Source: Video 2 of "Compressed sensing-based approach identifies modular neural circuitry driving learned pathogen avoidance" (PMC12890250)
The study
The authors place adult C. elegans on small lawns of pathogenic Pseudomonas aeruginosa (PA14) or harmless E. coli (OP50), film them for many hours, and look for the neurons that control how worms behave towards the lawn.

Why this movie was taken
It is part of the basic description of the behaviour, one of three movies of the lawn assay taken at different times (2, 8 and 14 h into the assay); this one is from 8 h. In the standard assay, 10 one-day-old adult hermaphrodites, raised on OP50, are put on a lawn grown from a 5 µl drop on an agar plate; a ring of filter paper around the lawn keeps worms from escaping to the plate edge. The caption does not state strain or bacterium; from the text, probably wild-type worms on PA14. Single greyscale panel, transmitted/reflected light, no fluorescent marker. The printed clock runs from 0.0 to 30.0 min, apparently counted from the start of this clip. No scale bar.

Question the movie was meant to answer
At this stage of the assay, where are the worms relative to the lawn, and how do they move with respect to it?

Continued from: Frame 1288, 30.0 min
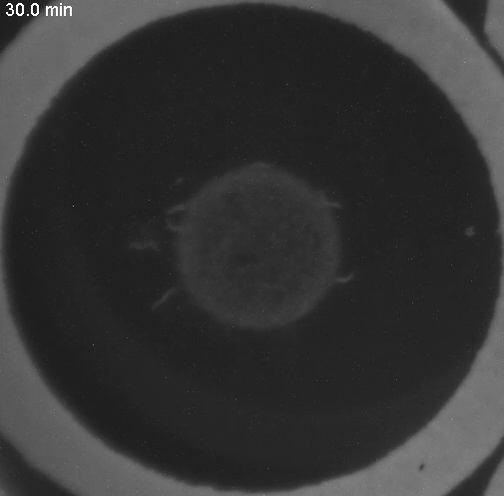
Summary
Adult worms on this lawn repeatedly weigh attraction to bacteria against cues or internal states that promote leaving. In other work, odour, oxygen, gut infection and neuromodulators shift that balance; this movie shows only its motor output. Nine worms can be resolved. At 0.0 min, five were inside and four outside but nearby. One re-entered directly (2.0–2.5 min) and settled in the rim. Another slid partly in, backed out within seconds (5.0–5.5 min), ran about two body lengths away and returned to touch the edge by 8.8 min. Inside, worms switched between staying near one place and crossing the lawn, resembling dwelling and roaming: the central dweller set off at about 11.1 min, and the roamer, after pausing about three minutes, moved to the rim and left at 13.8 min. From 11 min, worms emerged one at a time, some after probing the agar or a failed first attempt, and mostly remained beside the margin. Half-entries were often reversed (14.7–15.4 min); probable full entries occurred by 18.3 and 21.7 min. By 30.0 min, six worms touched or nearly touched the edge, one lay farther out and one was inside the lower rim. The population shifted from interior to margin without dispersing.

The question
At this stage, worms are both inside and outside, and those outside remain near the lawn (0.0, 14.6 min); by 30.0 min most are at its edge. They move by short excursions, probing, partial entries and returns. None went farther than about two body lengths or slightly more (5.0, 7.5 min), and the worm at 7.5 min was back at the edge at 8.8 min. The companion movies, apparently of the same plate, place this between two extremes: in the 2 h clip (3.5 min) nine worms occupy the lawn, with one making a brief trip out, while in the sampled frames at 14 h nine are outside, some near the filter-paper ring, with none resolved inside the lawn. So 8 h looks like a transition, with worms held at the edge. Exact entry counts are uncertain because bacteria dim bodies and contact confuses identities. Heads are unresolved, and without OP50, pathogen avoidance cannot be inferred.

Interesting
1. One worm lingered with one end at the edge from 8.8 to 30 min, apart from short lapses and a loop outward at 19.3–20.8 min. It may have been feeding while keeping most of its body in higher oxygen, or stalled between choices. I am confident of the posture, not the cause. Higher-resolution pumping records and altered ambient oxygen would test this.

2. All of the roughly seven clear exits (11.4–28.2 min) used one flank, where several worms also lay in the rim. Damaged bacteria, left-behind cues or touch could be involved. Coils followed contact near 14.5 and 27.1–27.5 min, but also occurred without it (5.0, 12.1, 29.4 min), so touch is not needed. Confidence is moderate for the clustering, low for cause. Compare exit positions with chance, test single worms, and use touch-defective *mec-4* mutants.

3. A worm stayed beside a darker central patch early, and one was there again around 15.0 min. The patch is larger in the 2 h movie and still present at 14 h, so it is neither a body nor made during this clip; it could be a thin or early-grazed centre that bacteria partly refilled. Confidence is moderate for the association, low for a role in feeding. Imaging fluorescent bacteria on lawns with artificial thin patches would test it.

